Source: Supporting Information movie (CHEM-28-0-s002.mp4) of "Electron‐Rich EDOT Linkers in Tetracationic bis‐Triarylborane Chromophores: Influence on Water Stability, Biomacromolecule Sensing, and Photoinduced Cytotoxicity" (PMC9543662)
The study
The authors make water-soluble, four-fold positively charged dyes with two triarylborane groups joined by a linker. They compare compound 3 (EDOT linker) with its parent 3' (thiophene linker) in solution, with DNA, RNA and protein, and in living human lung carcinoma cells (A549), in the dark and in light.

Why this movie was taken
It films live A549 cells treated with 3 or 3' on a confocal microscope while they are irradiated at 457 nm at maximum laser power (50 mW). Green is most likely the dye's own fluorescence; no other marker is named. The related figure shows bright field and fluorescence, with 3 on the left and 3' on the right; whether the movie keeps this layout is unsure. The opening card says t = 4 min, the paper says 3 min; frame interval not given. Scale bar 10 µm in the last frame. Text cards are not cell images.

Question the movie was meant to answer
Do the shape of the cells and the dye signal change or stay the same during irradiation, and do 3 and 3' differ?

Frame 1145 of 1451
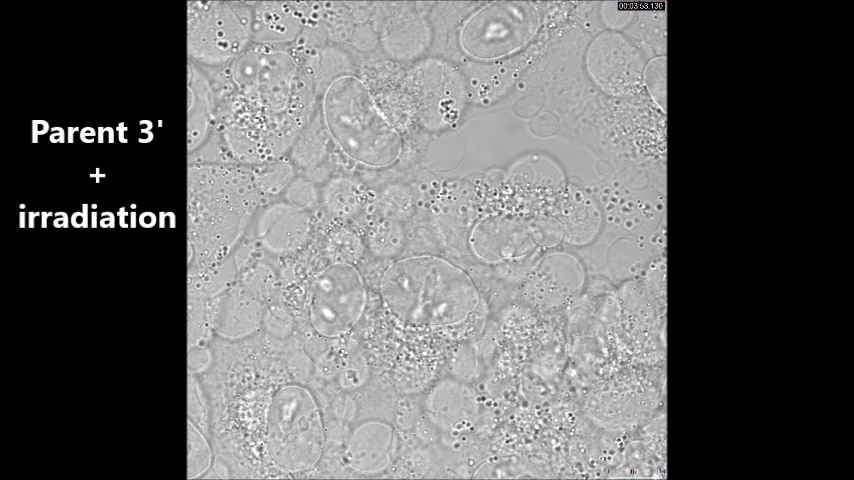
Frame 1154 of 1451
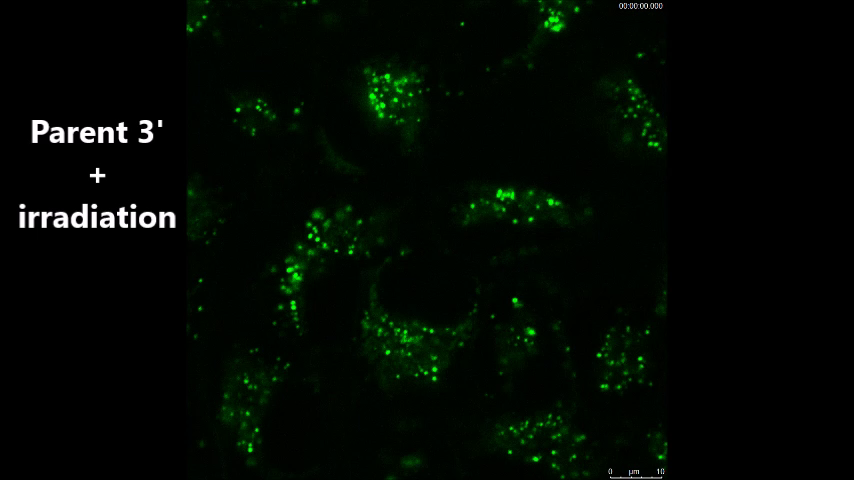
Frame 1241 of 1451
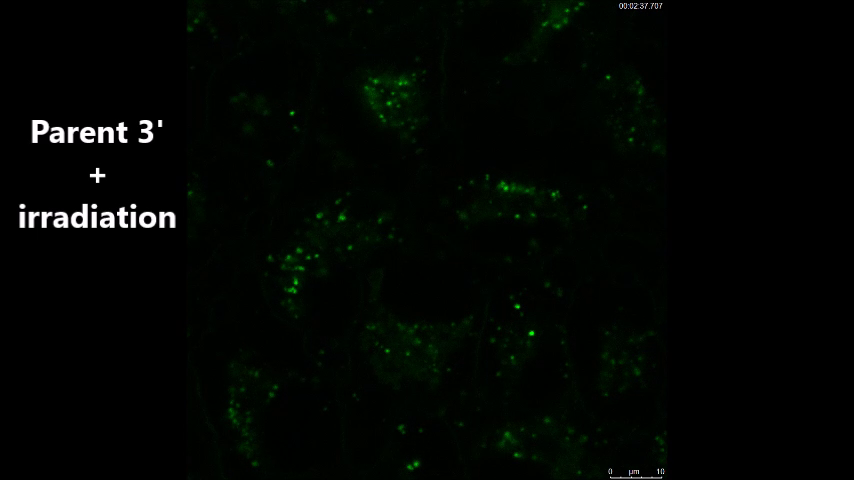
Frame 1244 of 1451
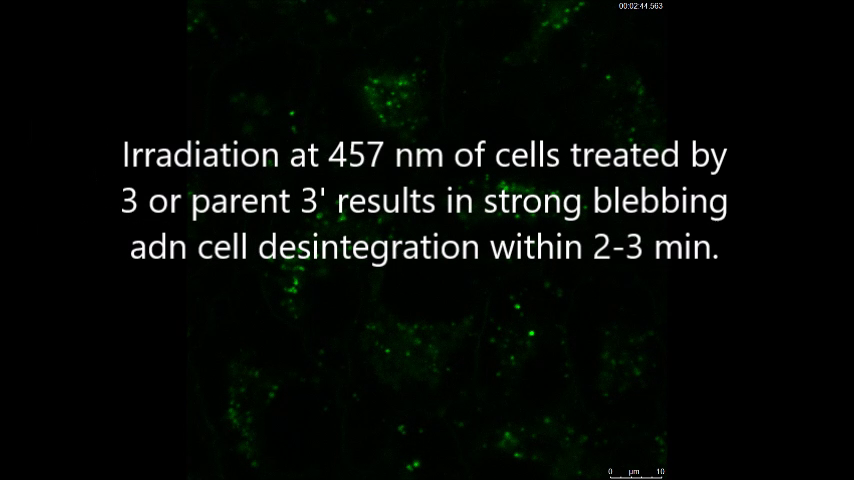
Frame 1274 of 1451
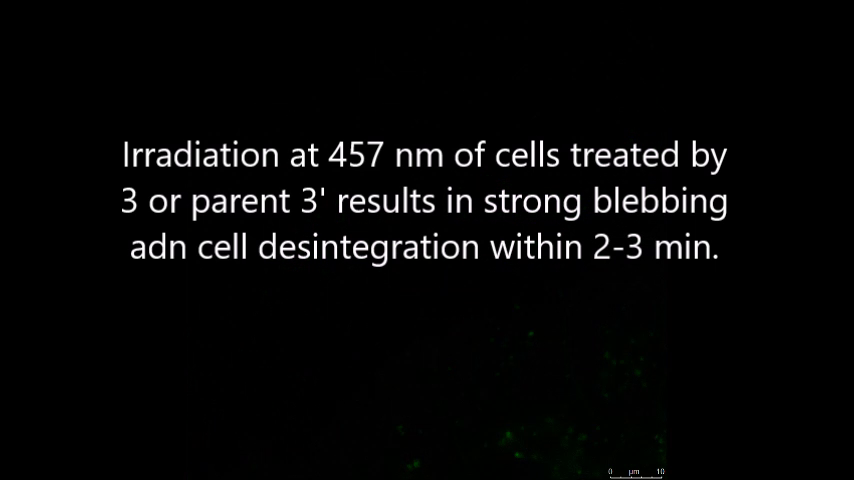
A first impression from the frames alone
With 3', border lines and bleb outlines appear as vesicle spots fade: possible transfer of dye to the plasma membrane. Seen: spots lose most signal by 1:22. Thin lines between cells emerge from about then, and by about 1:48 dark-centred rings match blebs and widen with them, while cytosolic haze does not brighten. Known: membrane injury with calcium entry can trigger lysosome exocytosis as a repair response. Inference: some vesicles may fuse with the surface and deliver dye there, losing dye without cytosolic release. Dye already in the membrane coming into focus, uptake from medium, or leaked dye rebinding to membrane would look similar.

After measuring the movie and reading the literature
Cell outlines appear as dye spots fade
In one field of cells loaded with dye 3' and lit with blue light, faint glowing cell edges become clearer as the bright internal dots fade, probably because weak edge staining is unmasked while cells change shape; few bleb outlines glow measurably, and nothing shows that the dots deliver dye to the surface.

None of the decisive tests can be run here: there is no z-stack, membrane marker, surface LAMP1 stain or calcium removal, and only one field per dye. The cause is therefore inferred.

What is seen: when A549 cells carrying dye 3' are scanned with strong blue light, their perinuclear dots fall to under a third of their starting brightness while thin bright lines between cells become clearer. Freshly detected line length grows from about 460 to 2,040 pixels, at all three thresholds, while dark lines do not increase. The bleb part of the claim is weaker. A few rings seem to follow bleb rims by eye, but only 2 of 16 measured blebs have a rim clearly above chance.

Is dye added to the edges? My first brightness test was flawed and has been replaced. With narrow tracking, flanks fall in 6 of 6 traced borders; the border itself rises by 11-31% in 4 and is flat in 2. Among 25 late-detected line pieces, 16 rise, 5 are flat and 4 fall, a count biased towards rises. Fitted line area also rises in 4 of 6 borders. Fading haze alone does not explain these rises. Swelling cells whose membranes are cut more nearly edge-on could, as could a small real gain of dye.

Compound 3 weighs against a simple link. Its borders are stained before blebs form, and its dots lose over half their signal while its border lines weaken; lines partly recover after about 2:20, when blebs are appearing.

Vesicle fusion is not supported. Only 4 of 204 dots lose more than 40% of their starting signal between scans, though faster or partial fusion would be missed. The dots overlap poorly with a lysosome marker. Haze and 5 of 5 nuclei dim, so no broad leak is seen. The edge gain is about 1% of the signal lost, so any source could supply it.

The source paper reports blebbing and bleaching, not edges; Fig. 14 shows them only faintly, and Fig. 12 has survival data only. The nearest paper opened describes related dyes that bleach and cause blebbing, one of them suggested at the membrane. What is left is a small observation: in one field, border lines hold or slightly gain brightness while the rest fades. Pre-existing edge dye made visible by fading haze and changing shape is most likely, at about 55%; rebinding of leaked dye is the main rival.

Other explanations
1. Leaked or damaged-cell dye rebinds to membrane: about 27%. For: absolute rise in 4 of 6 borders. Relative Cat2+ was suggested, from preliminary data, at the cell membrane. Against: cytosol haze and 5 of 5 nuclei dim, although these dyes brighten on DNA and protein. Fast capture or bleaching could hide a small leak.
2. Vesicle fusion with the surface, as proposed: about 6%. For: the same absolute rise; light injury can trigger calcium-dependent lysosome exocytosis. Against: spots fade smoothly; the median largest single-step loss is 18% and 4 of 204 lose more than 40% in one step. Median net shift is 7.7 px (about 1.4 µm), including tracker wander. Spots overlap poorly with LysoTracker (Pearson 0.333). Wild-type lysosome membrane proteins did not spread after fusion. Fusion faster than 6.9 s, or partial, is not excluded.
3. Focus change alone: about 7%. For: brightfield rims and nuclei change look. Against: spots stay sharp. No z-stack.
4. Uptake from medium: about 3%. A rinse and fresh medium are described, but for the colocalisation work.
5. Compression or display: about 2%. Blocks are visible and lines are faint, but growth lasts over a minute.
Budget: ridge gain (about 13,000 grey units) is about 1% of total loss and 8% of haze loss, so it cannot separate sources.

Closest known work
Nearest: PMC8518794 (opened). Related bis-triarylboranes in A549 bleach in 30 s to 1 min and cause blebbing within 2 min of 405 nm light; Cat2+ suggested at the membrane. Same bleaching and blebbing. What is left as new: border lines holding or slightly gaining brightness while spots and haze fade, in one 3' field.
PMC9543662 (opened; source): same cells; edges not described.
PMC3056768 (opened): light releases endosomal TMR-TAT into cytosol and nucleoli with blebbing; here cytosol and nuclei stay dark.
PMC9965410 (opened): photosensitizers move from lysosomes to mitochondria on light; different target.
PMC4904274 (opened): UVA triggers calcium-dependent lysosome exocytosis with surface LAMP-1; no dye transfer shown.
PMC439782 (opened, short passage only): wild-type lysosome fusion is mostly partial; membrane proteins do not diffuse out.
PMC9132078 (not opened): a membrane-targeting photosensitizer by design.

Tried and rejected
Peak test of a check: withdrawn, since several early peaks lay at the window edge (neighbouring spots); replaced by narrow tracking in a check. b5's early flank (7.7) is contaminated by nearby spots, so its 31% rise is the least secure. Late-selected mask alone: biased. Compound 3 spot means in a check include the text label; excluded in checks. Compound 3's last group in a check (1,656 px) overlaps the wipe and is not used. One shifted-skeleton null was undefined. Brightfield correlation also falls in untreated cells (1.0 to 0.32), so it is not a damage measure; bleb timing is by eye. A 'gap' region rises 2.7 to 3.9; not confirmed cell-free, and it goes against general dimming.

